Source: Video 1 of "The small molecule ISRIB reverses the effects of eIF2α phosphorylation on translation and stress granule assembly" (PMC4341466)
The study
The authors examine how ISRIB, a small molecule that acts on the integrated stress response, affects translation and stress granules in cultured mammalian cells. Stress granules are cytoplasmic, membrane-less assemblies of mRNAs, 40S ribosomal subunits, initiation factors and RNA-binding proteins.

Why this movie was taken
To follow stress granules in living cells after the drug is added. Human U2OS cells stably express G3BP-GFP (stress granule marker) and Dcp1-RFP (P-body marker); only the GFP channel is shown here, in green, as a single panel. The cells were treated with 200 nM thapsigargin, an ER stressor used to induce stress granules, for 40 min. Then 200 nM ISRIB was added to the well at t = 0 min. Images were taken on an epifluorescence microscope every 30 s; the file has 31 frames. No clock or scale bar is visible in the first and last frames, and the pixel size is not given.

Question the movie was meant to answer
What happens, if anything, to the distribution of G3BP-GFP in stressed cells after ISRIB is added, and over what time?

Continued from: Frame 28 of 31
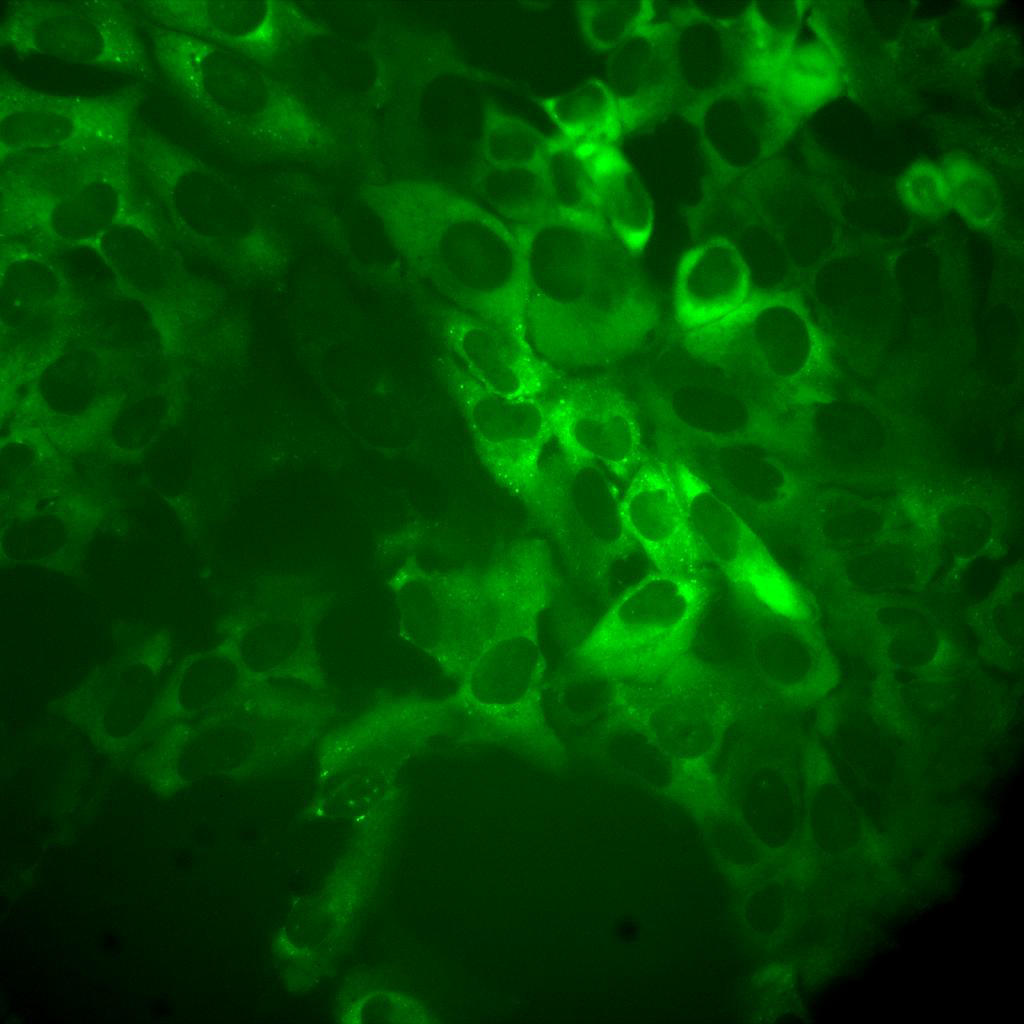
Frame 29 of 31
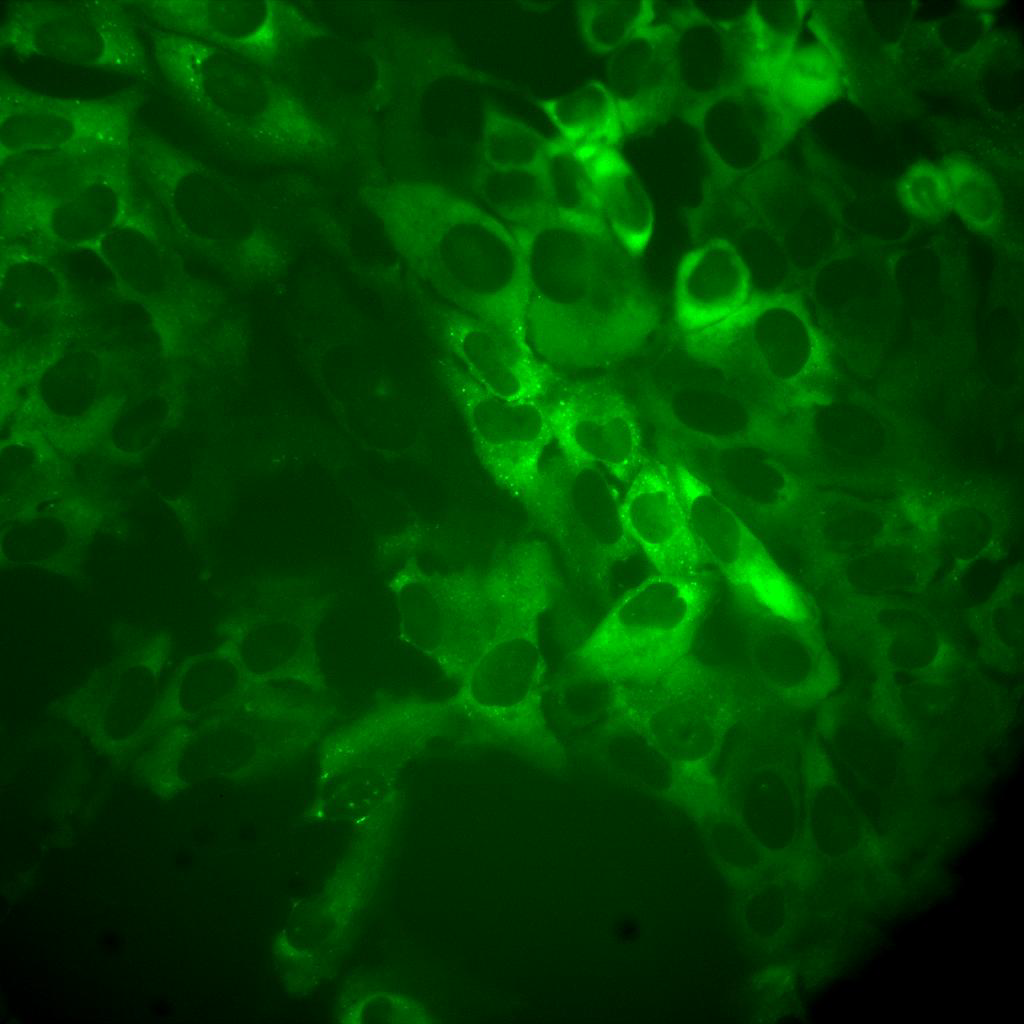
The residual stress granules show no resolvable change in this 30 s step, about 14 min after ISRIB. The same small G3BP puncta stay in place around the upper central nuclei, and the core set beside the cell-free gap remains compact. The cells that cleared earlier, including the one with the big central nucleus, keep smooth cytoplasm. The field dims slightly again, in nuclei and cell-free areas too, which supports reading the previous brightening as illumination or background rather than released G3BP.

Net G3BP loss is therefore at most slow in the remaining granules, while cleared cells show no reassembly. That fits initiation staying restored in most cells, with a few still holding enough untranslated mRNA to keep small granules. Some of the faintest leftover dots might instead be G3BP at or beside P-bodies, which are not expected to depend on the eIF2 block in the same way; the Dcp1 channel, not shown here, could test that.

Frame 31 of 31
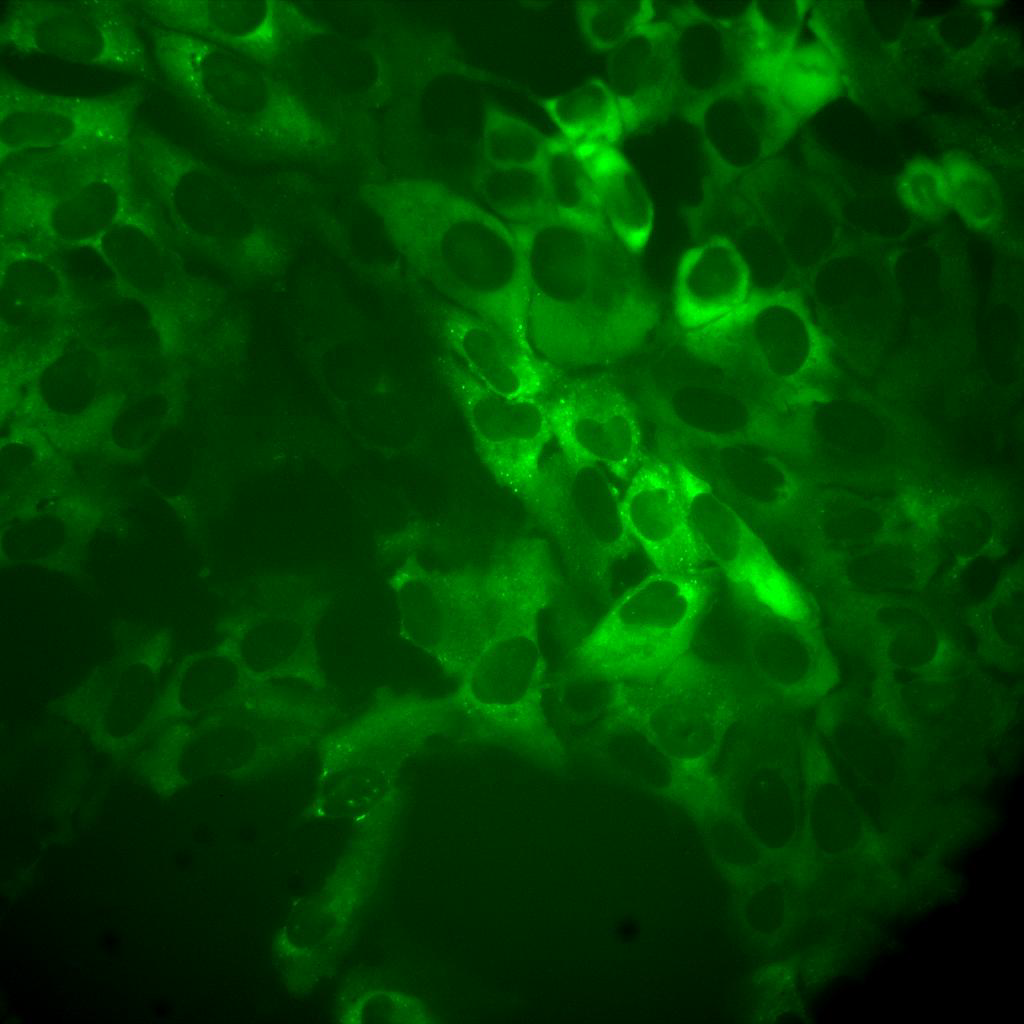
By 15 min after ISRIB, stress granules have largely dissolved in many cells that began with them, and the leftovers show no resolvable loss over this last minute. Small G3BP puncta still sit around the upper central nuclei. The compact set beside the cell-free gap keeps its place at roughly half to three quarters of its original contrast. Cleared cells, including the one with the big central nucleus, keep smooth cytoplasm with no re-formed granules.

Across the movie, granules held for about 5 min, were down to half their contrast by about 9 min and to about a quarter by 15 min, mostly fading or fragmenting in place. This fits granules that need a continuing initiation block: ISRIB probably restores eIF2B activity, so ribosomes reclaim granule mRNAs and G3BP returns to the cytosol. Translation itself was not measured, and spontaneous recovery would need a thapsigargin-only control. In Dcp1 images of the same field, about a third of the leftover puncta in the central group lie on P-bodies, several times more than expected by chance, whereas those beside the gap do not. Some central remnants may therefore be G3BP at or next to P-bodies, and the rest a slow tail, a partial balance or ISRIB-insensitive assemblies.

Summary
G3BP condenses with untranslated mRNA when stress blocks initiation. From other work, thapsigargin drains ER calcium and activates PERK. Phosphorylated eIF2 then inhibits eIF2B, which ISRIB can reactivate. After 40 min of stress, many U2OS cells held scattered stress granules, while some neighbours kept G3BP nearly diffuse. The granules held close to their starting contrast for almost 5 min after ISRIB, and a few neighbours joined. Fading began at about 5.5 min and was widespread by 7.5 min. Granule contrast was halved by about 9 min, down to a third by 11 min and to about a quarter by 15 min, so loss slowed but continued. Most granules faded in place, and some large ones loosened into smaller dots before clearing, as in recovery from arsenite [PMC5014549]. The cell with the big central nucleus still had a few puncta at 9 min, but was smooth by 11.5 min and stayed so. By 15 min most starting granules were gone or barely visible, with remnants around the central nuclei and in one cell beside the cell-free gap. After allowing for background light, diffuse G3BP rose no more in the big-nucleus cell than in an always-diffuse neighbour. Granules held only about a tenth of a cell's signal, so their release would be hard to see. Probably, ribosomes reclaimed the mRNAs that held the granules together.

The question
After ISRIB, G3BP-GFP shifts from granules to a mostly even cytoplasmic distribution within 15 min. Frames 1 and 9 show granules at 0 and 4 min, frame 12 the first slight loss at 5.5 min, frame 16 widespread fading at 7.5 min, frame 19 half loss at 9 min, and frames 24 and 31 extensive but incomplete clearing at 11.5 and 15 min. The movie clearly answers what happens to G3BP and when. P-bodies in the companion Dcp1 movie of the same field keep their contrast throughout, so focus drift is an unlikely cause and the loss is selective for stress granules. The movie only partly shows that ISRIB is responsible, because there is no thapsigargin-only control. It measures neither translation nor eIF2α phosphorylation, so restored initiation remains an inference. In earlier work on U2OS cells, ISRIB restored translation without lowering eIF2α phosphorylation [PMC3667625].

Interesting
First, granules hold for about 5 min before fading, although G3BP1 exchanges with the cytosol within seconds to tens of seconds in other stressed cells [PMC4344486, PMC5014549]. Drug entry, rebuilding of initiation complexes or slow mRNA exit could set this lag. I am confident of the delay, but not of its cause. Imaging single-mRNA translation and G3BP together, at several ISRIB doses, could separate these steps.

Second, one cell beside the cell-free gap keeps compact puncta near its nucleus at 15 min, while cells in the same medium clear. These granules started to dim only at about 9 to 10 min, then kept losing G3BP, which favours late or slow recovery over a fixed aggregate. They do not lie on P-bodies, unlike about a third of the remnants in the central group. The persistence is clear, but the cause is uncertain. Longer imaging and poly(A) RNA staining would help.

Third, several bright cells show nearly diffuse G3BP from the start, so high reporter level alone does not ensure large granules. At least one, the large neighbour of the cell with the big nucleus, holds a few fine puncta that also fade by about 10 min, so such cells may respond weakly rather than not at all. Their stress signal may be weaker or earlier; I am moderately sure, because widefield blur could hide small granules. Confocal imaging from thapsigargin addition, followed by phospho-eIF2α staining of the same cells, could test this.

